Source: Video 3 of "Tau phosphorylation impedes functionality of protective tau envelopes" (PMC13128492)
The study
The authors use purified proteins and cultured cells to test how phosphorylation affects tau on microtubules. Tau can bind a microtubule as single diffusing molecules or cooperatively, in cohesive patches called envelopes.

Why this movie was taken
It is a cell-free experiment on the effect of adding a kinase to tau already bound to microtubules. Human tau made in bacteria (low phosphorylation) was first incubated for 10 min on taxol-stabilized microtubules (porcine brain tubulin) fixed to a coverslip. Active Cdk5/p35 kinase was added at t = 0 min, with tau kept in solution. A companion movie uses heat-deactivated kinase. Magenta is fluorescent tau, imaged by TIRF; the microtubule is black, imaged label-free by interference reflection microscopy. The caption says 10 nM GFP-tau, whereas the text gives 15 nM and an mNeonGreen tag. Single panel; the printed clock runs from 00:00 to 07:30 min over 91 frames, about 5 s apart. Scale bar 2 µm.

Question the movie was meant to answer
Does the tau signal along the microtubule change after active Cdk5 is added, and if so, where and how fast?

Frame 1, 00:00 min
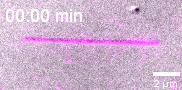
Tau binds along the outer surface of a microtubule through its positively charged repeat region, which grips the negatively charged lattice. Known from other work, it does so either as single molecules that diffuse and turn over within seconds, or cooperatively, as envelopes. Even inside an envelope single bacterial tau molecules stay only about 6 s, longer than outside it (PMC13714281), so an envelope is a crowd of exchanging neighbours and not a fixed coat. Here a taxol-stabilized microtubule, about 10 µm long, is fixed to the glass, so loss of tau should not require the track itself to depolymerize. Tau remains in solution, so its coverage reflects a running balance of binding and release. Cdk5/p35 transfers phosphates from ATP to serines and threonines followed by proline, many of them flanking the repeats; the added negative charge could weaken tau's hold on tubulin, its contacts with other tau, or both.

At kinase addition, tau coats essentially the whole microtubule, with a strong, nearly continuous signal from end to end and no clear bare gap. The display is saturated along most of the microtubule, so denser and sparser stretches cannot be told apart: the coat could be one envelope, several, or envelopes joined by dense non-cooperative tau. The slight sideways offset between tau and microtubule is probably channel misalignment. Whether tau later retreats from boundaries, opens gaps or thins uniformly will help separate these.

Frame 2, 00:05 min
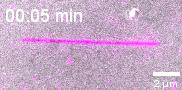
Tau still covers the microtubule from end to end five seconds after kinase addition, with no gap and no retreat from either tip, so no large loss has begun; the display is still saturated along most of the track, so a modest thinning would be hidden. Tau and microtubule now overlap almost exactly, which supports the earlier reading that their sideways offset was a registration or drift effect and not a real displacement of tau.

The lack of early loss says adding the kinase solution did not by itself strip tau off within seconds. Cdk5/p35 must mix in, find tau on the lattice or in solution, and modify its sites one catalytic event at a time, so probably too few molecules carry enough phosphate yet to loosen the coat. This interval is too short to tell an envelope from dense non-cooperative binding, because neither would be expected to thin before phosphorylation accumulates.

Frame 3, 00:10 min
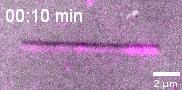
Tau's coat is now seen to have two levels of coverage: a dense, sharp-edged patch about 2.5 µm long at one end of the microtubule, and a much weaker line along the rest, with a slightly stronger spot near the middle. An abrupt step between dense and sparse tau is what an envelope beside non-cooperatively bound tau should look like, so the coat was probably never one uniform envelope. Display saturation in the first two frames could have hidden a step already present.

The drop outside the patch cannot yet be counted as release. In this frame the tau signal is broadened and shifted off the microtubule while the surroundings darken, as expected if focus and illumination changed when the kinase solution arrived; such blur would fade a thin, sparse coat more visibly than a dense one. Weakly held tau could truly leave first, since it turns over in seconds, but that needs a sharp frame. The microtubule still runs its full length, so the track itself is intact.

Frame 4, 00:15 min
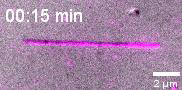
The dense tau patch at one end of the microtubule holds its ground. Its inner boundary sits where it did five seconds ago, and it still spans about 2.4 µm, with no measurable retreat. That stability fits an envelope, in which neighbouring molecules retain one another, although five seconds is too short to rule out slow loss at the edge.

Outside it, tau again forms a clear continuous line along the rest of the microtubule, including the weaker mid-lattice patch, which now stands out less. Tau and microtubule are also sharper and closer together, so the faintness at 00:10 was probably mostly defocus. With the image no longer saturated along much of the track, the line is clearly weaker than the end patch, which confirms the two levels of coverage. Some rebinding from solution is possible, since non-cooperative tau exchanges within seconds, but focus alone could explain the recovery. No phosphorylation-driven loss is yet evident.

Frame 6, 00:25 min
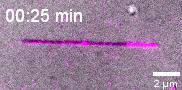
Tau is thinning along the whole lattice outside the end patch, while that patch persists. In ten seconds the outside signal loses roughly half its strength, slightly sooner next to the end patch than on the outer half, leaving a weaker but still visible line. The microtubule stays dark and sharp, so this is real release and not defocus.

The end patch keeps its inner boundary and about 2.4 µm length, as an envelope should when cohesive neighbours delay loss, whereas singly bound molecules exchange quickly and respond first to a lower affinity. A bright spot also remains mid-lattice, but it is no wider than the optical limit, so it may be a tiny envelope or simply a tau cluster.

Phosphorylation is the likelier cause. Dilution on adding the kinase solution could look similar, but in the companion movie with heat-deactivated kinase, tau outside the envelope increases during the first minute. Free tau is not measured directly here.

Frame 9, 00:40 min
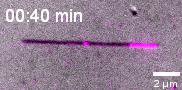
Tau outside the two patches continues to leave, so that by 00:40 most of the lattice carries almost no detectable signal. The residual line fades over the interval without lasting recovery, on a microtubule that stays sharp and full length. This supports real release over the defocus explanation: non-cooperative binding has shifted to a much lower balance, with tau leaving faster than it rebinds.

The end patch remains dense, but its inner boundary may have begun to retreat, by roughly 0.2 µm toward the microtubule tip, leaving about 2.2 µm. That step is near the optical resolution, so it needs to continue before counting as disassembly. The mid-lattice patch persists as a compact spot, too small to measure reliably.

Loss at an edge with a still-dense interior would fit an envelope, where boundary molecules have fewer neighbours holding them. Phosphorylation may be weakening both binding modes. The diffuse background tau signal falls too, though proportionally less than the lattice signal, so some loss of tau near the surface cannot be excluded.

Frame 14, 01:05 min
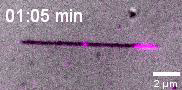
The end envelope is now disassembling from its inner edge, so the small step suspected at 00:40 was the start of a real retreat. Over 25 s this boundary moves about 0.4 µm toward the microtubule tip at a fairly even 16–18 nm/s, leaving dense tau over roughly 1.7 µm. The opposite edge stays at the tip, and the interior remains strong without gaps, although display saturation could hide modest thinning.

Edge molecules have neighbours on only one side, so they probably escape more easily once phosphorylation weakens their grip on tubulin or on each other; each net departure exposes the next molecules. Why the tip-side edge holds is unclear. The mid-lattice patch persists but is weaker in the final 10 s, as a small envelope with little protected interior might be, though focus could contribute. The lattice between the patches stays nearly bare, so released tau does not visibly re-accumulate. In the companion movie with inactive kinase the envelope edge advances over these same seconds, so adding the solution is unlikely by itself to drive this retreat.

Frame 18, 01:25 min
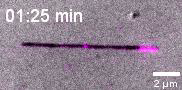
The end envelope keeps disassembling from its inner edge, at nearly the same speed as before. This boundary moves about 0.3 µm toward the microtubule tip in 20 s, somewhat more in the first 10 s, leaving dense tau over roughly 1.5 µm. With tubulin dimers about 8 nm long, that averages about two rows of lattice uncovered per second. The remaining interior stays bright and unbroken, so loss is concentrated at the boundary, as expected if interior neighbours still hold one another. Display saturation could still hide some thinning inside.

The tip-side edge stays at the microtubule end, so disassembly remains one-sided. The mid-lattice patch persists, so its weakening at 01:05 was not the start of rapid dissolution. The rest of the lattice stays at its low level and no new envelope forms.

Continued retreat, with tau still supplied from solution, would fit phosphate accumulating on tau and shortening each molecule's stay at the edge.

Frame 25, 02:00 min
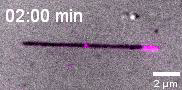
The end envelope is still disassembling from its inner edge, but more slowly. This boundary creeps about 0.2 µm in 35 s, without a measurable pause, leaving dense tau over about 1.3 µm. The average is below one tubulin row per second, less than half the previous rate. The rate therefore does not simply rise as phosphate would be expected to accumulate. Possibly the most easily modified tau is lost first, or the lattice nearer the microtubule end holds tau better; the movie does not tell these apart.

The tip-side boundary stays at the microtubule end, so the envelope still shrinks from one side only. The interior remains bright and unbroken, although saturation could still mask thinning. The mid-lattice patch survives in place, and the rest of the lattice stays nearly bare, so free tau landing there does not seed an envelope.

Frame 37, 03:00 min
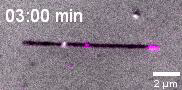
Tau's end envelope keeps shrinking from its inner edge, uncovering nearly 0.4 µm in this minute and leaving roughly 0.9 µm of dense tau at the microtubule tip. The average is somewhat below one tubulin row per second, close to the previous rate, with retreat in both halves of the minute. Video compression pins the coloured signal in steps, so short pauses in it should not be read as tau holding its ground.

The inner boundary stays as sharp as before and the remaining interior stays bright, so tau is still lost mainly at the edge, with no measurable thinning inside, although saturation limits that test. The tip-side edge holds. The much smaller mid-lattice patch also survives, so patch length alone does not set lifetime; local lattice or anchoring differences could protect it.

An interference-bright particle settles on the outer half at about 02:25 and stays. It probably masks the microtubule rather than severing it, and it does not seed tau binding. The bare lattice gains no new envelope.

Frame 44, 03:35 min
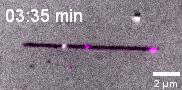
The end envelope keeps shrinking and has begun to look like a compact remnant, with about 0.6 µm of dense tau left from roughly 0.9 µm. Its inner boundary retreats a further 0.15–0.2 µm at about 5 nm/s, and the tip-side edge now seems to pull in by 0.1–0.2 µm, exposing a short dark stub of microtubule beyond tau. If that lasts, the earlier view that the tip-side edge holds applied only to the longer envelope. Each shift is close to the optical limit, so both need confirmation.

With edges closing from both sides, fewer tau molecules have a full set of neighbours, so edge loss and interior thinning become hard to separate. Tau signal at the tip falls by about a third, roughly in step with the loss of length, so thinning is not required; the softer, rounder look could come from blur of a short patch.

The mid-lattice patch persists almost unchanged, which argues against photobleaching as the main cause of the end envelope's loss. Some local feature probably retains tau there. Bare lattice gains no new envelope.

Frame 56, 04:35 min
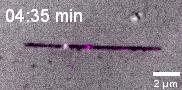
Tau's end envelope disassembles completely. Its compact remnant still holds at 03:45, dims sharply by 03:55 and is gone as a patch by 04:05; the faint signal left there sinks over the next 20 s or so to the level of the rest of the lattice and does not rebuild. The microtubule beneath stays dark and full length, so tau has left an intact track. The remnant fades in place more than it shortens. Near the optical limit, further edge loss would appear as dimming, but a cooperative collapse is also possible once too few neighbours remain to hold one another.

Before vanishing, the remnant is centred about 0.35 µm inside the microtubule tip, with its outer edge 0.1–0.2 µm short of it, supporting a small late retreat of the tip-side edge.

The mid-lattice patch persists, so neither defocus nor photobleaching readily explains the loss. It outlives a much longer envelope, so it is probably held by a local lattice feature or is a tau cluster rather than a typical envelope. Weak signal along the bare lattice probably includes residual non-cooperative binding, although compression blurs it.

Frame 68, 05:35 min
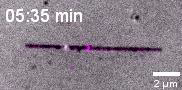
Tau has settled into a new, low balance on the microtubule. The end envelope does not re-form in the minute after its collapse, although tau is still supplied from solution and the track remains full length. Tau on the bare lattice is faint and shifting: a weak stretch between the mid-lattice patch and the former envelope at 04:35 is gone by 04:45 and flickers again around 05:00, and a faint signal at the former envelope's tip around 05:05 does not build. This fits brief, non-cooperative binding too sparse to nucleate a patch, though compression makes single flickers unreliable. In other work, tau phosphorylated in cells binds taxol microtubules three to ten times more weakly than bacterial tau and forms envelopes only at substantially higher concentrations (PMC13714281), so phosphorylated tau at this concentration is probably too dilute to rebuild one.

The mid-lattice patch stays in place, fluctuating without net loss. A fainter fluorescent spot about 1.6 µm off the microtubule also persists, showing that some labelled material sticks to the glass. This strengthens the suspicion that the mid-lattice patch is an adherent tau cluster, not a kinase-resistant envelope.

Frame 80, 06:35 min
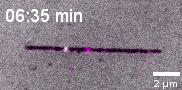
Tau stays at its low balance for another minute, with no new envelope on the microtubule two and a half minutes after the end envelope vanished. The track remains dark and full length, so tau still has lattice available. Faint signal near the former envelope's tip in the last 20 s is no stronger than earlier flickers and never builds a sharp-edged patch.

Tau on the lattice is therefore probably too sparse, or too weakly cooperative, to nucleate, as expected if phosphorylated molecules now dominate the pool. The limit is time: the original coat was given 10 min to form, so this shorter absence does not prove that tau has lost the ability to build envelopes.

The mid-lattice patch keeps its place and size; its slightly softer look at 06:35 is within its usual fluctuation. Such persistence while the rest of the lattice stays nearly empty still suits a stuck cluster or local anchoring better than ordinary exchange.

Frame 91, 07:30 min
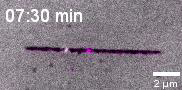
Tau stays at its low balance to the end of the movie, with no new envelope almost three and a half minutes after the end envelope vanished. Faint tau near that envelope's former tip fluctuates without fading away or building a patch, so it is probably sparse, non-cooperative binding. The microtubule remains full length, so lattice is still available. The mid-lattice patch outlasts the movie with no net loss in these last minutes, which still favours a stuck cluster or local anchoring over ordinary exchange.

Over the whole movie, tau left the lattice outside the dense patches within about 40 s, then the 2.4 µm end envelope was lost by 04:05. Its inner edge retreated at about 15 nm/s until 01:25 and about 5–6 nm/s afterwards, before the last 0.6 µm faded in place. This two-step loss fits phosphorylation weakening both tau's grip on tubulin and its cooperativity. One microtubule cannot separate those effects. With heat-deactivated kinase, the companion movie shows the opposite outcome: its envelope grows by about 7 µm in the same time, so kinase activity, and not the addition itself, is the likely cause.

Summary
Tau binds the microtubule surface either as singly held, rapidly exchanging molecules or as envelopes, in which neighbours retain one another. Coverage reflects a balance between binding from solution and release, which phosphate added by Cdk5 could shift by weakening tau's grip on tubulin, its cooperativity, or both. At 00:00 tau coats the whole microtubule, about 10 µm long, in a saturated image. By 00:25 tau is thinning across most of the lattice, leaving a sharp-edged 2.4 µm end patch, probably an envelope, and a mid-lattice spot at the optical limit. By 00:40 the lattice outside them is nearly bare. The end envelope then shrinks mainly from its inner edge, to about 1.7 µm at 01:05, 1.3 µm at 02:00, 0.9 µm at 03:00 and 0.6 µm at 03:35. Its remnant fades in place and is gone by 04:05. No envelope re-forms by 07:30, although the microtubule stays full length. The mid-lattice spot persists throughout.

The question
Yes: tau signal falls strongly after active Cdk5 is added. Loss is uneven. Tau outside the dense patches leaves within about 40 s, whereas the end envelope retreats from its inner edge, at about 15 nm/s until 01:25 and 5–6 nm/s afterwards, and disappears by 04:05. Only the mid-lattice spot clearly remains at 07:30. The movie answers where and how fast clearly for this one microtubule, apart from the first 15 s, when saturation and focus hide detail.

The companion movies point to kinase activity as the cause. With heat-deactivated kinase, the envelope on the microtubule shown grows by about 7 µm over the same 7.5 min, and tau outside it increases in the first minute. Even when tau is removed from solution, envelope edges with inactive kinase retreat at only about 3–5 nm/s over the first minutes, against about 12–13 nm/s with active kinase. Lowered free tau alone is therefore an unlikely explanation, although the diffuse background tau signal also falls here, and these are single examples. In other work, bacterial tau binds with a dissociation constant near 6 nM and tau phosphorylated in cells with 18–60 nM (PMC13714281); the 10–15 nM used here lies between, so phosphorylation could move tau from above to below what an envelope needs. The persistent spot argues against bleaching.

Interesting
First, the envelope's inner edge retreats from about 00:40, while its tip-side edge holds until roughly 03:20. The microtubule end, or lattice polarity, may stabilize tau there. Confidence in the asymmetry is high for this envelope, but low for its cause: in the companion with tau removed and inactive kinase, an envelope reaching a microtubule end does retreat from that end. Polarity-marked microtubules carrying both internal and terminal envelopes would test it.

Second, the retreat slows by more than half after 01:25, and the last 0.6 µm or so dims in place between 03:45 and 04:05. The slowing is well measured here but unexplained; the final fading may be cooperativity failing below a minimum size, or edge loss too short to resolve. No gap opens inside this envelope, whereas longer ones break into pieces in the companion with active kinase and tau removed. Unsaturated intensity profiles, or single-molecule dwell times in envelopes of different lengths, could separate these.

Third, the mid-lattice spot outlives a much longer envelope. It is probably a stuck cluster, but a lattice defect or local curvature could retain tau; faint spots also outlast the envelopes in the companion with active kinase and tau removed. Confidence is moderate for unusual retention and low for its cause. Photobleaching recovery would test exchange; washing tau out and back in would show whether the site recruits it again.

